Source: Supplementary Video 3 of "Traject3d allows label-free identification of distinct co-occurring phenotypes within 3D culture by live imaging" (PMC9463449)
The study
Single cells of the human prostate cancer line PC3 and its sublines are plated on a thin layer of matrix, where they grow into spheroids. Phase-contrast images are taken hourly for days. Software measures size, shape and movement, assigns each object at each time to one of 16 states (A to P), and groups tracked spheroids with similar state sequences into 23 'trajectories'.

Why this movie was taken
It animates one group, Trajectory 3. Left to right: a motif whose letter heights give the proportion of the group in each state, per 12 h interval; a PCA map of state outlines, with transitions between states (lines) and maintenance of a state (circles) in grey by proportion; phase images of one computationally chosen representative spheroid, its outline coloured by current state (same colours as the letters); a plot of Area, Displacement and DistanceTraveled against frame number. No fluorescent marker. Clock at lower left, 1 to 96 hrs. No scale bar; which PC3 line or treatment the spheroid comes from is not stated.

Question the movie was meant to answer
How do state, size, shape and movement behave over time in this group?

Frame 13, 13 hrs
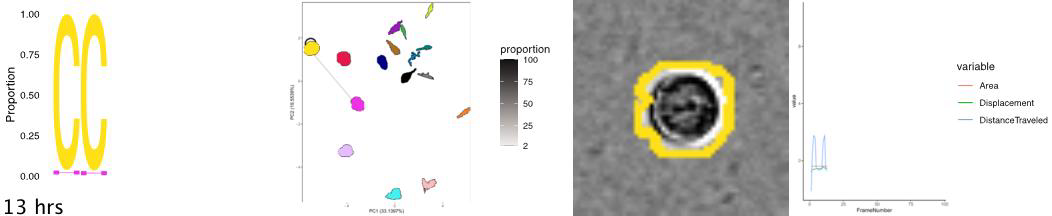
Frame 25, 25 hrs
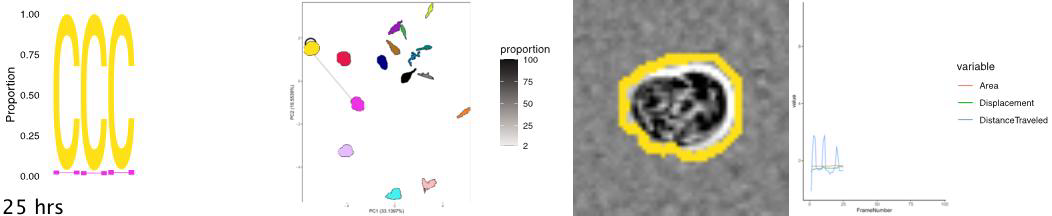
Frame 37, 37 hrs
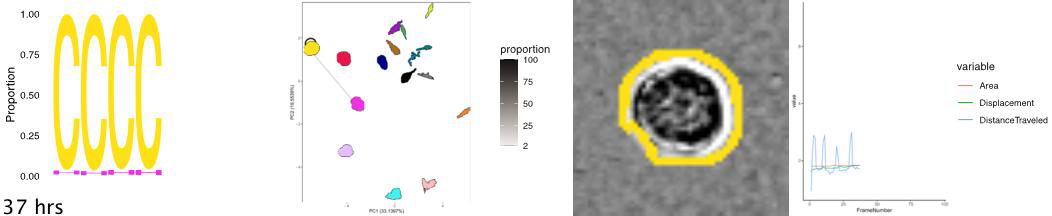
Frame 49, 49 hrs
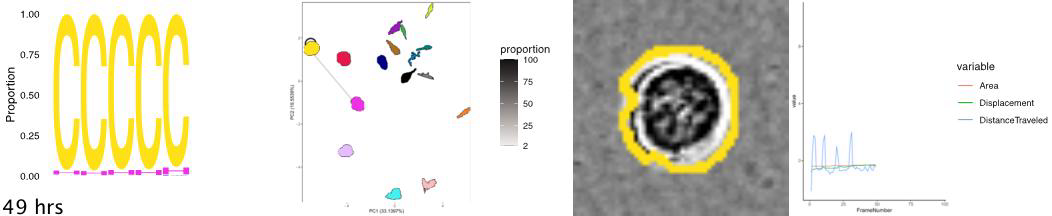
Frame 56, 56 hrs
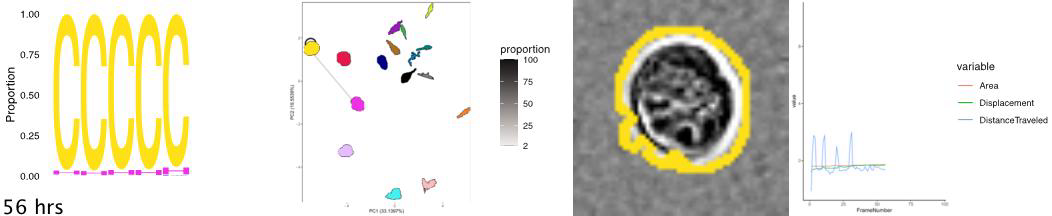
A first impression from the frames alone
Alternation between round and elongated forms may be tumbling of an elongated cluster rather than repeated loosening and recompaction. Seen: the body is a clear doublet at 14, circular at 17, oblique and oval at 20, seamed at 22, tilted the other way at 28, elongated along a different axis at 30, smaller and round at 33 and 37, wide at 36, wide at 55, and elongated along another axis at 56. Rounder views often look smaller and elongated views larger, and the long axis changes direction within an hour or a few hours. Established: cohesive 3D epithelial clusters, including small ones, can rotate persistently. Inference: a rigid doublet or elongated cluster rolling out of plane would look round and small end-on, and long with a seam side-on, without any change in adhesion or tension. This reverses the main reading in the notes. In-plane rotation alone was already found not to match, which leaves out-of-plane rolling open.

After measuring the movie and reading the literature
Long-round switching of a cluster: rolling unproven
One small prostate cancer cell cluster keeps switching between long and round; in most of its rounding events it also gets wider, as if drawing itself together, but two events look more like rolling and a flat movie cannot settle which it is.

What would decide between rolling and shape change, 3D or faster imaging, does not exist for this movie, so the cause is untested. What follows concerns one cluster, with one comparison cluster.

The alternation is real. A single cell appears to divide between hours 13 and 14 and its descendants switch between long and round: 97x56 pixels at frame 14, 75x65 at 17, 109x70 at 27, 104x71 at 36, 84x83 at 49. Long views are larger (rho 0.36-0.54 with three tracings), not so in the single cell before and reversed after frame 60.

The first reader's test, area rising with elongation, came out positive but cannot decide. In simulation a cluster lengthening at constant volume also gains area, with slope 0.33 against 1.0 for rolling; the measured 0.61 [0.37, 0.92] lies between.

The short axis separates the ideas better: rolling of a rigid elongated body keeps it, rounding at constant volume widens it. Some pairs I first chose by hand favoured shape change strongly. An automatic picker with growth removed gives a weaker answer: nearer constant volume in 4 of 6, 3 of 5 and 2 of 3 events with three tracings. One event, 47 to 49 or 50, is nearer rolling in all three; two others change with tracing. Median widening (1.05-1.10) overlaps both simulated models, and the picker makes 28-45% of simulated rolling events look like shape change.

The clearest single event is the first. From 14 to 17 the doublet widens from 56 to 65 pixels while volume-equivalent diameter stays 65-69, as for daughters drawing together after division (mechanism inferred). The third tracing does not pick this event. Overall minor-axis slope is also negative, -0.18 [-0.30, -0.03]. The Trajectory 2 cluster favours shape change more firmly: 6 of 8, 5 of 7, 5 of 7 events, median widening 1.14-1.16, no area-aspect coupling.

I lean to shape change as the main cause (55%), with substantial added turning at 25%, rolling alone 10%, imaging and tracing 10%. The interior pattern is lost within an hour after division, which fits turning or rearrangement.

The paper shows this spheroid in Fig. 5j as round and non-motile, and Supp. Fig. 10 scores the group almost wholly as state C; rolling or rounding was not found in the passages searched. Rotation of epithelial groups is known; the nearest paper I opened, PMC9943890, tracks it directly in colonies. What is left as new is small: a quantified, undecided case.

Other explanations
1. Shape change plus substantial out-of-plane turning (about 25%). For: intermediate area slope; 47 to 49 nearer rolling; axis turns up to 69 degrees per hour. Against: those frames have fringe rings and outline gaps.
2. Rigid rolling alone (about 10%). For: positive area-aspect slope; 2 of 6, 2 of 5 and 1 of 3 events nearer rolling. Against: the first event widens in both tracings that pick it; minor-axis slope excludes 0, narrowly. A triaxial doublet turning twice could mimic event 1 but needs about 25% more volume than frame 13 (from a check axes).
3. Focus, halo and segmentation (about 10%). For: events change with tracing; area jumps fitting no model; authors avoided texture features because of focal-plane variation. Against: the paper's outline gives the same correlation; outline minor axis, growth-corrected, widens in 5 of 6, 5 of 5, 2 of 3 events.
4. In-plane rotation alone: excluded, since it cannot change area or aspect ratio (geometry).
Interior pattern: uncorrelated after 1 h once divided (0.26 adjacent vs 0.27 distant), though the measure recovers a rotated copy and works in the single cell (0.47 vs 0.37). It fits turning or rearrangement equally.

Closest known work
Nearest opened: PMC9943890 (T84 colonies; passages read). Same: cohesive epithelial groups rotate; it also cites rotation of breast cells in laminin-rich gel and of MDCK aggregates. Differs: expanding colonies with rotation tracked directly.
PMC4686989 (model; passages read): cell division and contacts influence coherent motion; cites Tanner 2012 and Wang 2013, not opened. Differs: simulated confined sheets.
PMC9803321 (opening only): model of doublet shape from cortex and adhesion. PMC11609601 (opening only): MDCK doublet after division, about polarity.
Left as new: only a short-axis and area test in one PC3-type cluster (plus one comparison), with an undecided answer. Eight title/abstract searches (26, 27, 30-34, 39) found no PC3 equivalent, which is weak evidence of absence.

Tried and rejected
- First segmentation script failed.
- Area-aspect correlation as proof of rolling: constant-volume elongation also gives it in simulation (r 0.4-0.6), so it cannot decide.
- Hand-picked pairs (14-17, 27-30, 36-38) made shape change look clearer than it is; replaced by automatic, growth-corrected events, which weakened the claim.
- Frames 35-60 alone: area slope interval -0.46 to 1.57.
- Third tracing finds only 3 events and misses the first.
- Trajectory 4 slope meaningless; Trajectory 1 segmentation unstable.
- Interior pattern tracking fails at 1 h after division.

